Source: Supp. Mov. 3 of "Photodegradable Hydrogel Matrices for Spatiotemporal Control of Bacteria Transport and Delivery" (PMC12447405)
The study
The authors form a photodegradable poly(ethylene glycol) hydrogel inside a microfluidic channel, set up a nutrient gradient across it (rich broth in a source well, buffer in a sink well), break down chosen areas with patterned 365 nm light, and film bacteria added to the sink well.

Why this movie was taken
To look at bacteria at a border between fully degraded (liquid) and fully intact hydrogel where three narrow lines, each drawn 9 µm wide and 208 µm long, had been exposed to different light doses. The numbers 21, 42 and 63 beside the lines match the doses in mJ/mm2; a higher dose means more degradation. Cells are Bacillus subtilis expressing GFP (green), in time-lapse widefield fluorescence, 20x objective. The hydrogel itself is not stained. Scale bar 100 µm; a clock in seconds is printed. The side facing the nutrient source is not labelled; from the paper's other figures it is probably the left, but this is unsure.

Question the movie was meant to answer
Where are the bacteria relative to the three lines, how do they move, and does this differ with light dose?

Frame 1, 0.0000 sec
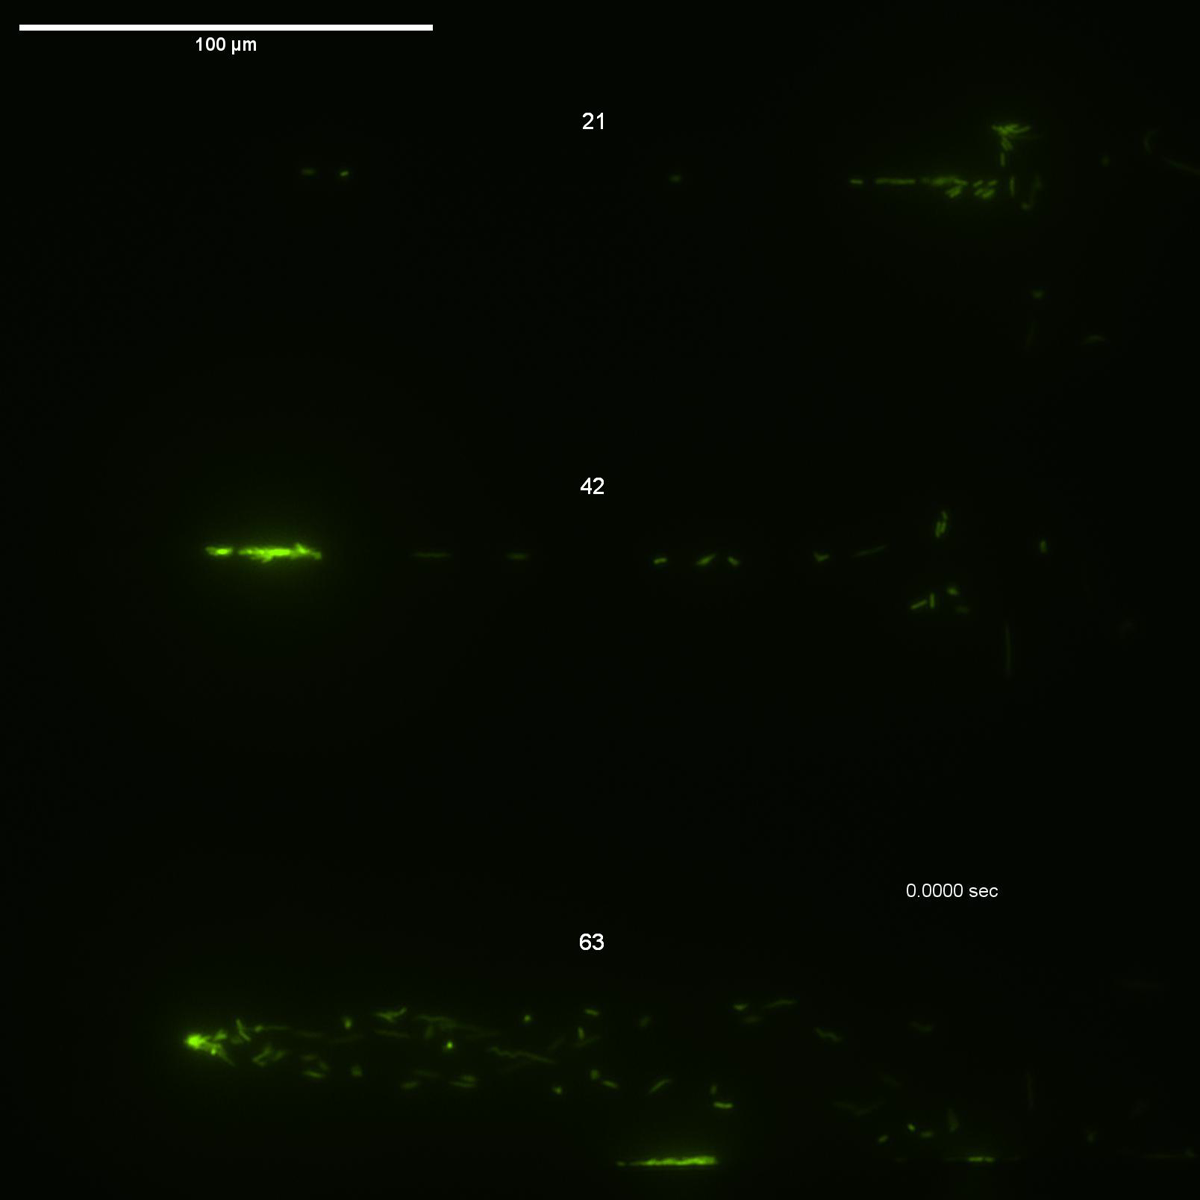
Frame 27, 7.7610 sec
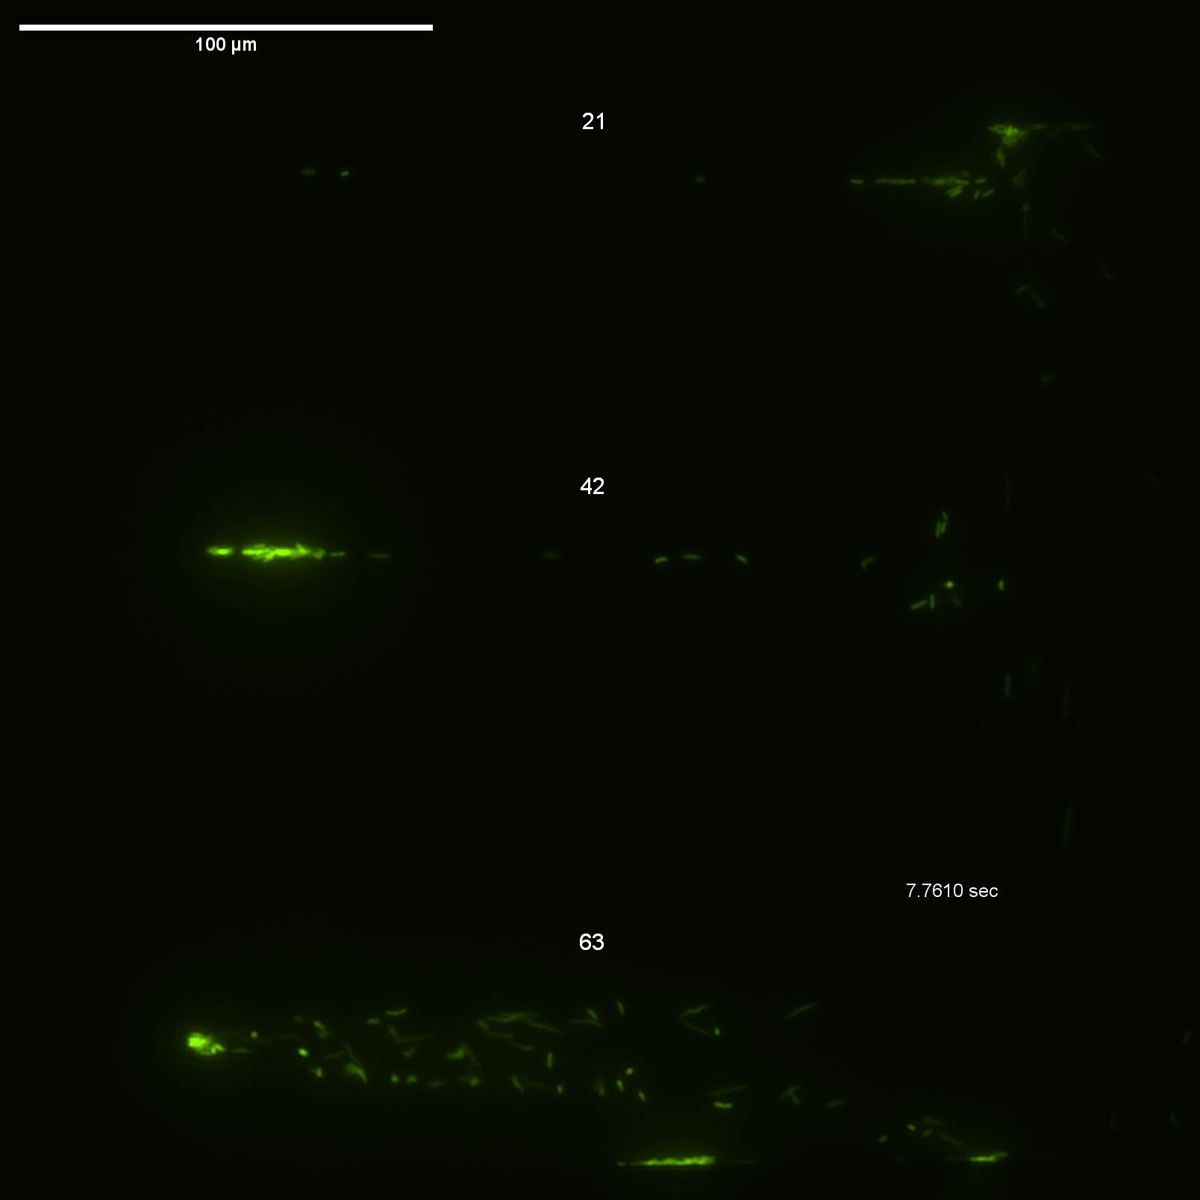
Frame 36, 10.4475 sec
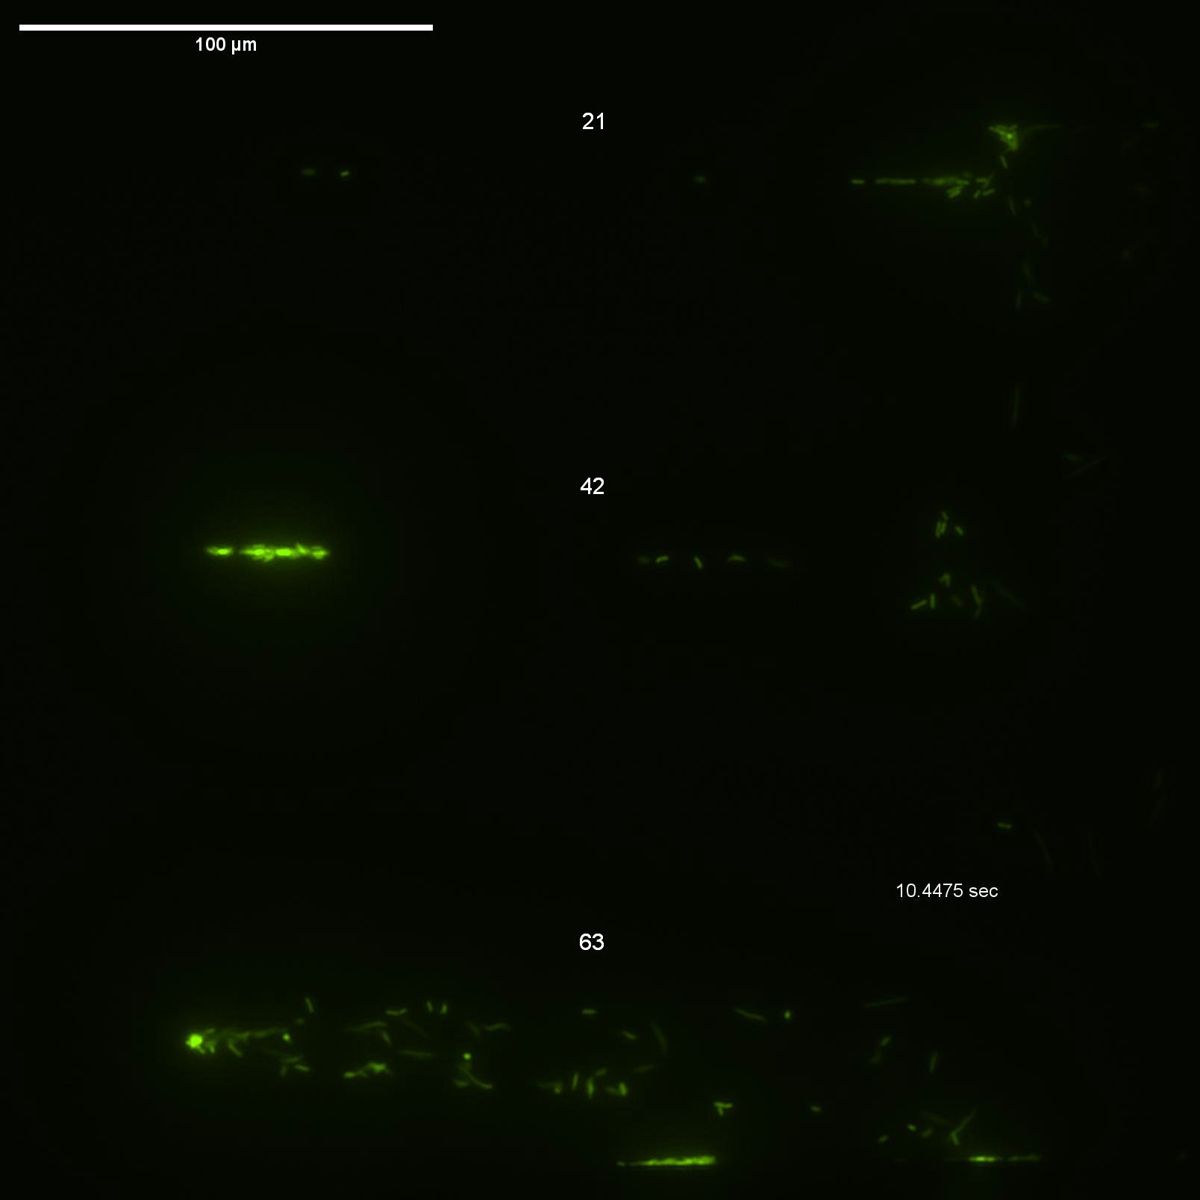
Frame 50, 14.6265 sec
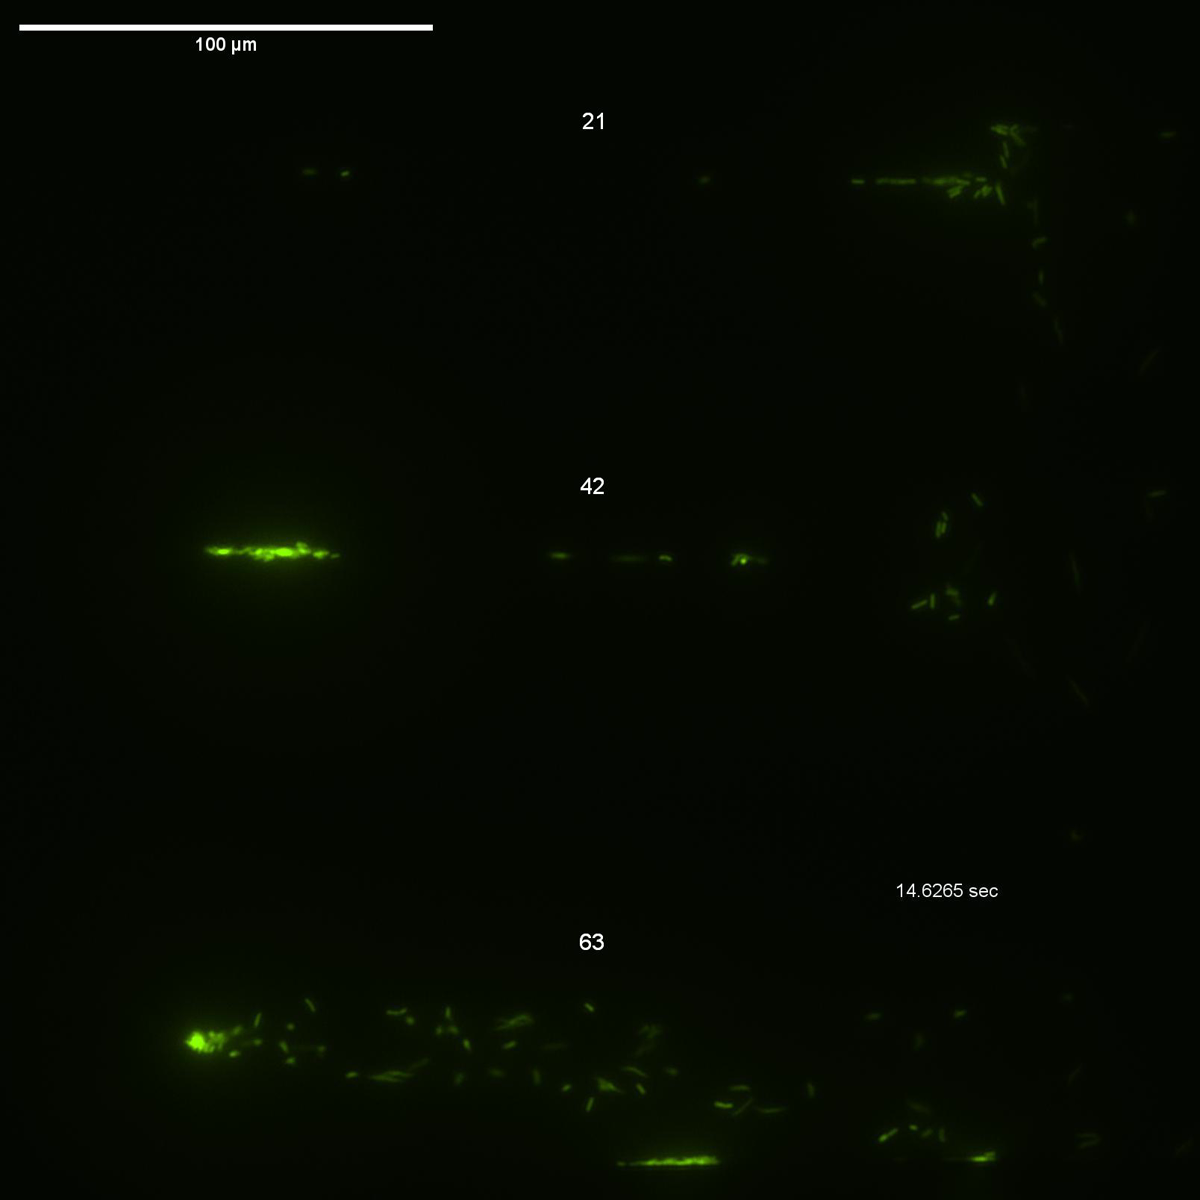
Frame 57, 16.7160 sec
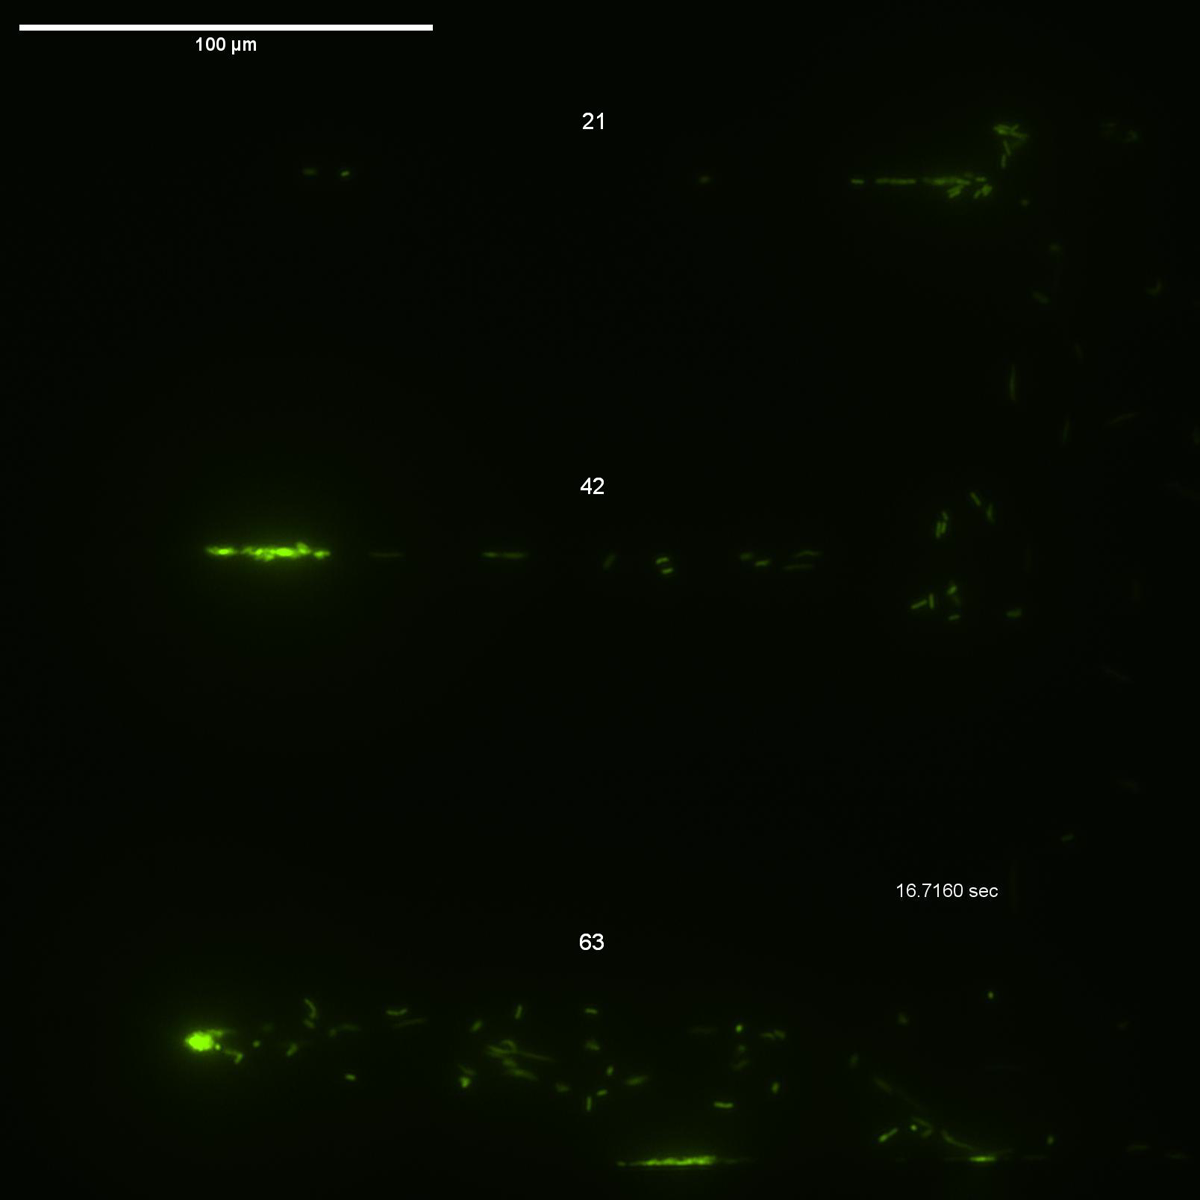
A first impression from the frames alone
Free swimmers at 63 stay enriched in the inner part for the whole minute instead of spreading to the mouth. Seen: cells at 63 reverse, turn and cross the zone, yet the inner two thirds stay well populated, the stretch nearest the mouth stays sparse in most frames, and the tip core more than doubles. Established: cells swimming at around 20 µm/s could cover the 208 µm line several times in a minute. Inference: a bias probably maintains this pattern, such as chemotaxis to the presumed source side, a funnel-shaped wall, or slower swimming where the gel is firmer. Two-way traffic alone would not predict it unless the outer region is harder to cross or cells swim out of focus there.

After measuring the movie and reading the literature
Swimmers crowd a dead end's presumed food side
In one one-minute film, bacteria swimming freely in the most strongly light-softened line stay about two to four times denser towards its closed, presumed food-side end than near its mouth, although about as many swim out as in, as expected if a population has already balanced in a nutrient gradient (a cause not tested in this line).

What is untested comes first. No film of this line without nutrients, or with cells that cannot sense them, was available, and I could not resolve a swimming bias in single tracks. The distribution below is seen; its cause is inferred.

The 63 line is a dead-end pocket about 18 µm wide near its tip, opening to about 40 µm at the mouth. Bacillus subtilis swims freely in it but is not evenly spread. Per unit area the inner part holds about 2.6 times more cells than the outer part, in 201 of 201 frames. Removing cells that stay put leaves the gradient, falling over about 90 µm and on into the almost empty reservoir. Away from walls the contrast is 4.6-fold. Widening explains part of it; lost focus does not, since integrated fluorescence falls too. The tip cluster's bright area grows from 16 to 41 µm2.

The first reader saw this correctly but expected fast cells to even it out. A biased random walk balanced by random spreading gives a lasting gradient with no net traffic, and crossings inward and outward nearly match at most positions. Equal traffic is therefore no evidence against chemotaxis, nor for it.

Chemotaxis toward the source side is the best explanation, at about 75%. Unbiased simulated swimmers were never enriched inside under four wall rules; biased ones were. The paper plots the same crowding in a wider pocket, and without nutrients that pocket is almost empty. It recurs in 2 of 3 other movies opened: 2.5-fold in one, and in 6 of 6 frames of a delivery movie. B. subtilis forms similar profiles in oxygen gradients.

Several measurements do not fit neatly. Reversals looked more likely for inward-heading cells in the inner zone, opposite to the simplest bias; simulated tracks show the test is skewed that way and blind to moderate bias. Tracks starting nearest the tip drifted slightly outward. The simulations do not reproduce the weaker contrast at walls. The swimmer count along line 42 is flat. Slower swimming inside could add about 1.2-fold, and density steps down near the middle rather than falling smoothly.

The paper shows this line's crowding as an image but gives no profile. What is left as new is a set of numbers for one line in one movie: an ordinary case of a known behaviour.

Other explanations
Funnel geometry or wall trapping (about 5% as main cause): four wall rules without bias gave 0.5-1.0, never enrichment. The earlier value of 0.4-0.5 belongs to the sliding rule alone. Two-dimensional model without chirality or hydrodynamics.
Slower swimming inside, from firmer gel or crowding (about 12% as main cause; probable minor part): streak p90 is not shorter inside (8-10 v 7-9 µm), but the fast share of core cells is 0.39-0.44 inside v 0.47-0.53 outside and linked moving speeds are 10-11 v 12-13 µm/s, about 1.2x each. Local gel stiffness was not measured.
Focus or smear near the mouth (under 3%): integrated fluorescence falls too.
Stuck cells: cells that stay put were removed and the gradient remains.
Tip growth or shedding, cell-cell attraction, aerotaxis (about 5% together as main cause; not tested): tip brightening within a minute is too fast for division, so arrivals or focus change (inference).

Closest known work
PMC12447405 (source, opened): Fig. 3C is the same crowding in a wider liquid pocket, with a no-gradient control. Left as new: only the numbers for the narrow 63 line and its near-balanced traffic.
PMC5516866 (opened, passages): steady B. subtilis profiles in linear oxygen gradients, exponentially shaped; same organism and kind of profile, different attractant, no gel dead end.
PMC13078776 (opened, passages): E. coli chemotaxis in walled lanes, best at 8 µm width; drift reported, not a dead-end profile.
PMC9515231 (opened; search words hit only references, so abstract used): theory of run rate and accumulation.
PMC8092623, PMC7214458, PMC9117307: listings only, not opened.

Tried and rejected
An automatic outline failed beyond x = 800; a hand-drawn one replaced it. Nearest-position tracking had inner step lengths close to a frame-shuffled null, so inner speeds and reversals are not trusted. Mutual-neighbour linking missed simulated bias 0.3. The claim that geometry depletes the inner part was dropped: three other wall rules give 0.92-1.0. No closer paper found.

